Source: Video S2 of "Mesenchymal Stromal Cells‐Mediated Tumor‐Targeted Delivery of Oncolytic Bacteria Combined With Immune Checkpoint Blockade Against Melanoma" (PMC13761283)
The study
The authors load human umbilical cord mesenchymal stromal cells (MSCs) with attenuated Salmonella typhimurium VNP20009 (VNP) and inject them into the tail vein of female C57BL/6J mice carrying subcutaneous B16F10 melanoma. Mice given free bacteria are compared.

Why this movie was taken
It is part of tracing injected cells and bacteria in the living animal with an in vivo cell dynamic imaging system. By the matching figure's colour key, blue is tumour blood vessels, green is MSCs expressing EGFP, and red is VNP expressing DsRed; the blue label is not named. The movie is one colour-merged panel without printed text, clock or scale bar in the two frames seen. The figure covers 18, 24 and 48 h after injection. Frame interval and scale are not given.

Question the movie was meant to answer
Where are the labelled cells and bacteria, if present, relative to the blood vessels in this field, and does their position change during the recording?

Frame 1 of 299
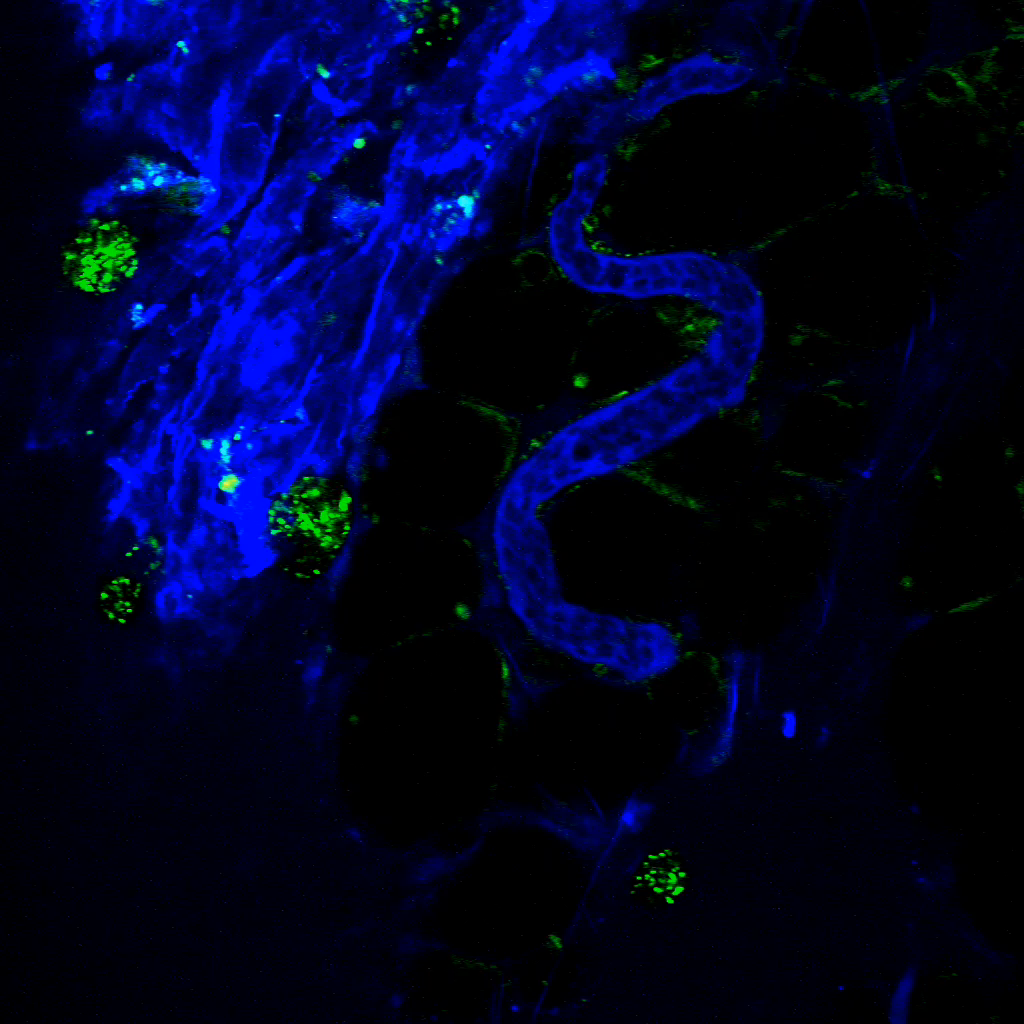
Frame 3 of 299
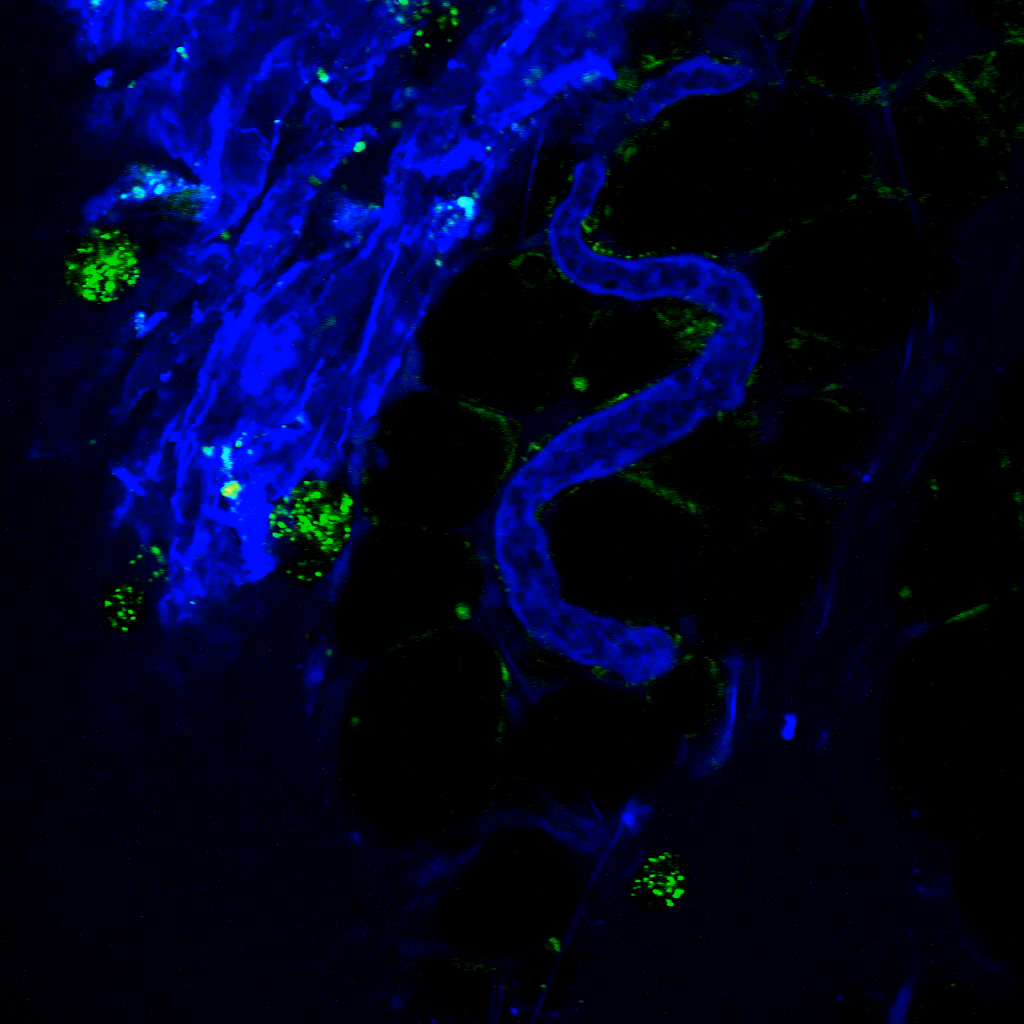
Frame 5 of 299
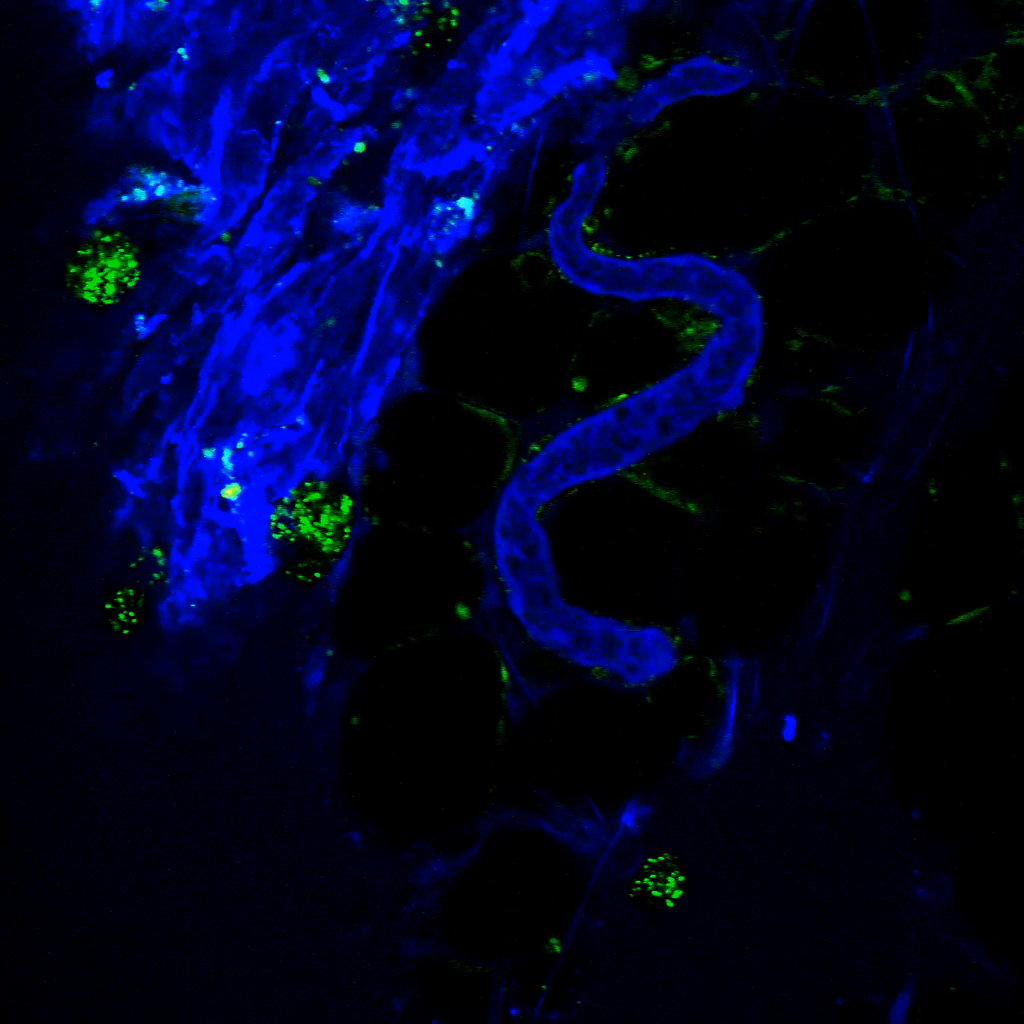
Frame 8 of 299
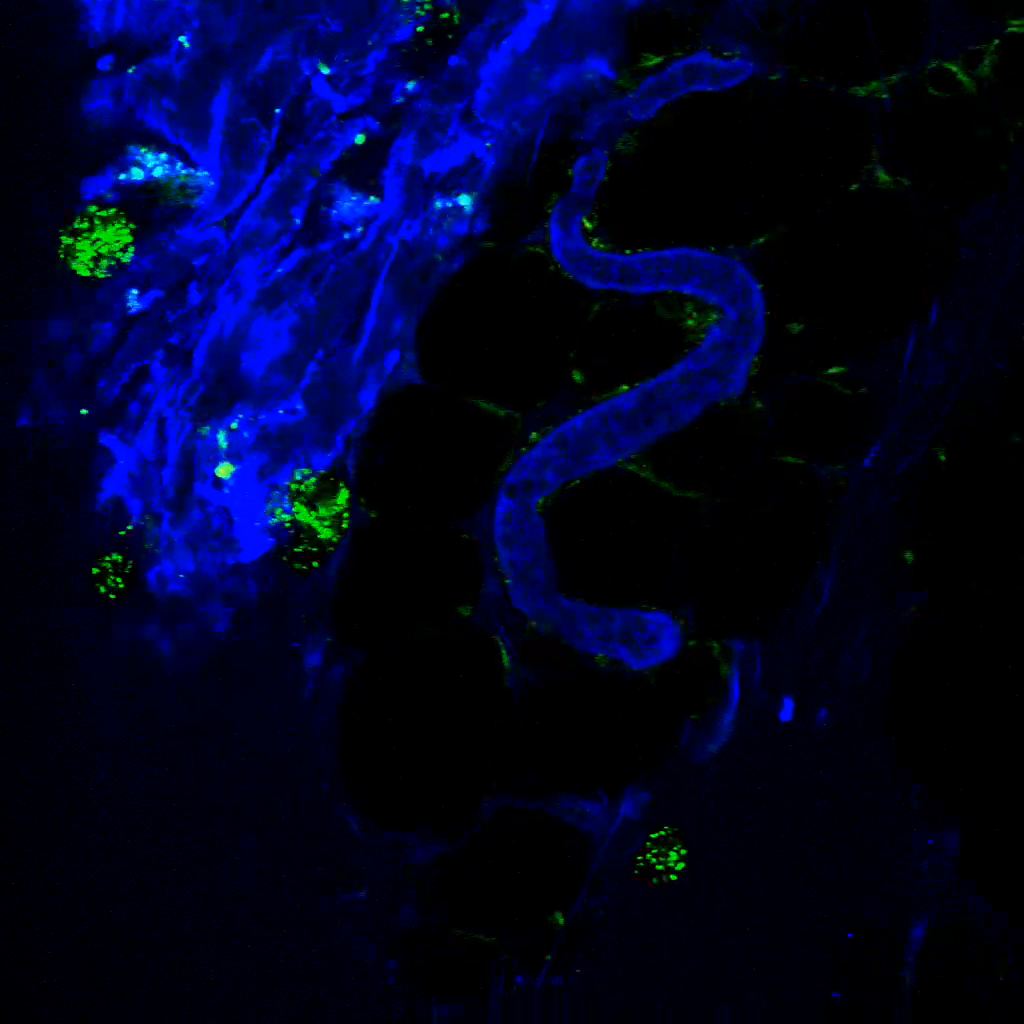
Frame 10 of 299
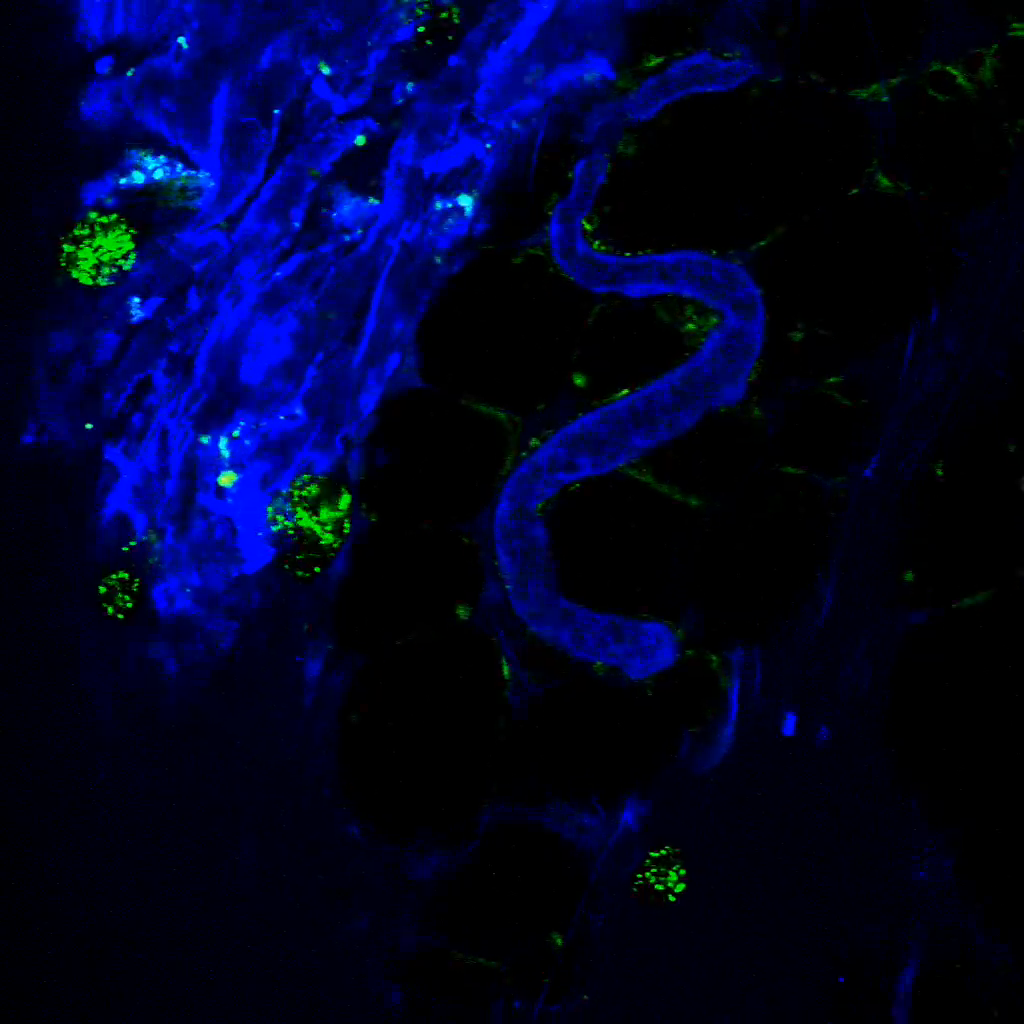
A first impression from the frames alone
Two separate granular cell classes: round bodies with EGFP-channel granules only, and irregular cells whose granules carry both vascular label and EGFP-channel signal. Seen: the round bodies hold dozens of discrete EGFP-channel granules with almost no vascular-label signal over most of their area. Clusters close to them hold granules positive in both channels, and the split persists all movie. Known: tissue macrophages readily take up many circulating tracers that reach the tissue, while mast cells are rounder, packed with granules and often sit near connective tissue and vessels. Inference: if the mixed clusters are tracer-laden phagocytes, the nearly tracer-free round bodies are less likely to be macrophages. That leaves MSCs with EGFP in vesicles, or autofluorescent mast cells. Because free EGFP should fill the cytoplasm, the mast-cell reading threatens the use of these bodies as MSC evidence.

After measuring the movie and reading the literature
Green granular bodies lacking vessel dye
In one movie of mouse tumour tissue, four round bodies full of green granules contain almost no vessel dye while some nearby clusters carry both signals, so green alone may not identify the injected stem cells.

No test of cell identity was possible: there is no marker, spectrum or uninjected control, and Figure 3D could not be opened. What follows is about colour and dye only.

The movie was meant to locate injected stem cells, read as green, among blue vessels. The first reader saw round green-only bodies and irregular two-colour clusters. Both exist, but the divide is less clean than described.

In the four fully visible round bodies, 72 of 82 granules have blue/green below 0.5, including all 46 in A, C and D; the exceptions are in B, where one lobe overlaps stained tissue. All four exclude the dye: blue inside is 0.08-0.29 of that outside, as low as in at most 3% of nearby random discs. A fifth, cut off by the frame edge, is mixed. Of 33 granules in four named clusters, 17 carry blue clearly above their surroundings. Three clusters pass a shifted-mask test; the brightest, mix3, fails in all 10 granules. Among 48 other puncta in the fibrous zone only 14 pass. Clear examples at both ends are therefore real, with intermediates between.

The colour split appears again in Video S4, in two green-only bodies and two mixed clusters, one marginal. The dye exclusion does not: blue inside/outside is 1.82 and 0.81 there. It should be claimed only for four bodies in one movie. S3 lacks green cells but cannot serve as a control.

Mixed clusters are probably phagocytes. Skin perivascular macrophages take up circulating dextran, and phagocytic skin macrophages are autofluorescent. This cause is inferred; the blue label is not named in the passages read.

For the round bodies the choice between MSC and mast cell is too narrow. Blood-cell shadows suggest bodies of 18-42 um with 2-3 um granules, large for mast cells of about 10 um in human skin, but scale may be wrong twofold. Lipid-rich or autofluorescent native cells, MSCs with vesicular EGFP, and macrophages that missed the dye all remain.

A caution follows. On the side of the field with fat and vessel, 75 of 109 puncta are green-dominant too, so green may not be specific to EGFP; this is untested. Published work found no viable intravenous MSCs beyond the lungs, whereas this paper reports MSC-EGFP in tumours by flow cytometry.

The passages and supplement text read do not describe these classes. Tracer uptake and autofluorescence are known; only this field's arrangement is new. An uninjected tumour at the same settings, with human nuclear antigen, F4/80 and avidin, would decide.

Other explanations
Identity of the four full round bodies, my estimates, none tested:
(1) Native autofluorescent or lipid-rich cells other than mast cells: about 35%. For: large granules, fat setting, green at fat-cell rims. Against: no marker; red is only compression residue, while lipofuscin or melanin often gives red.
(2) EGFP-MSCs, vesicular or dying: about 30%. For: size plausible, green only, dye exclusion suits an intact cell, flow cytometry in the paper reports MSC-EGFP in tumours from 18 h. Against: punctate; no DsRed inside (0 red-dominant objects in S2), though group and time are unknown; PMC3458305 found no viable MSCs beyond lungs.
(3) Mast cells: about 20%. For: round, granular, dye-free. Against: about 10 um with 0.3-2 um granules in human skin (PMC7484787), below the inferred size; C and D remain possible given scale.
(4) Macrophages that did not meet or keep the dye: about 15%. For: exclusion is not universal (S4a, T). Against: B touches bright dye.

The split:
- Compression or colour bleed: rejected as the main cause (ratio differs over tenfold between A and mix1), but accounts for blue residue in C and D.
- Depth overlap: weakened for mix1, mix1b, mix2 by the shift test; remains for mix3, B's left lobe, T and most other fibrous-zone puncta.

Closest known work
Nearest, opened: PMC4961461, mouse dermal perivascular macrophages take up intravenous dextran in intravital confocal imaging. Same: tracer-laden cells near vessels. Differs: healthy ear, no injected MSCs, no green-only bodies.
PMC9619110, opened: autofluorescence marks phagocytic skin macrophages, abundant in perilesional skin, rare inside tumour. Differs: flow cytometry, other tumour, no tracer.
PMC3458305, opened: no viable intravenous MSCs beyond lungs; label elsewhere may be debris or phagocytosed cells. Same: the caution. Differs: mouse MSCs, no tumour imaging.
PMC10834363, opened: human umbilical cord MSCs mainly in lungs up to 3 days. Differs: healthy mice, whole-body light.
PMC7484787, opened: label-free human dermal mast cells, about 10 um. Differs: human skin, lifetime method.
PMC5996070, opened in part: avidin labels mast-cell granules in living mice; a deciding test.
Left as new: only the description of four dye-excluding granular bodies beside two-channel clusters in this one field.

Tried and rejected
Dye exclusion as a general mark of green-only bodies: rejected, S4a 1.82 and S4b 0.81. mix3 as dye-laden: rejected, 0 of 10 granules. A clean two-class split across the fibrous zone: rejected, only 14 of 48 other puncta pass. Blue inside C and D granules: no more than in isolated green puncta. Drift and repeated frames: periodic breathing, about 9 frames, no duplicates. DsRed in the bodies: none in S2; the same rule finds 131 objects in S4 and 41 in S3. Automatic blob sizing of blood cells: unreliable, replaced by eye and autocorrelation. S3 as negative control: group unstated. Figure 3D: not available.

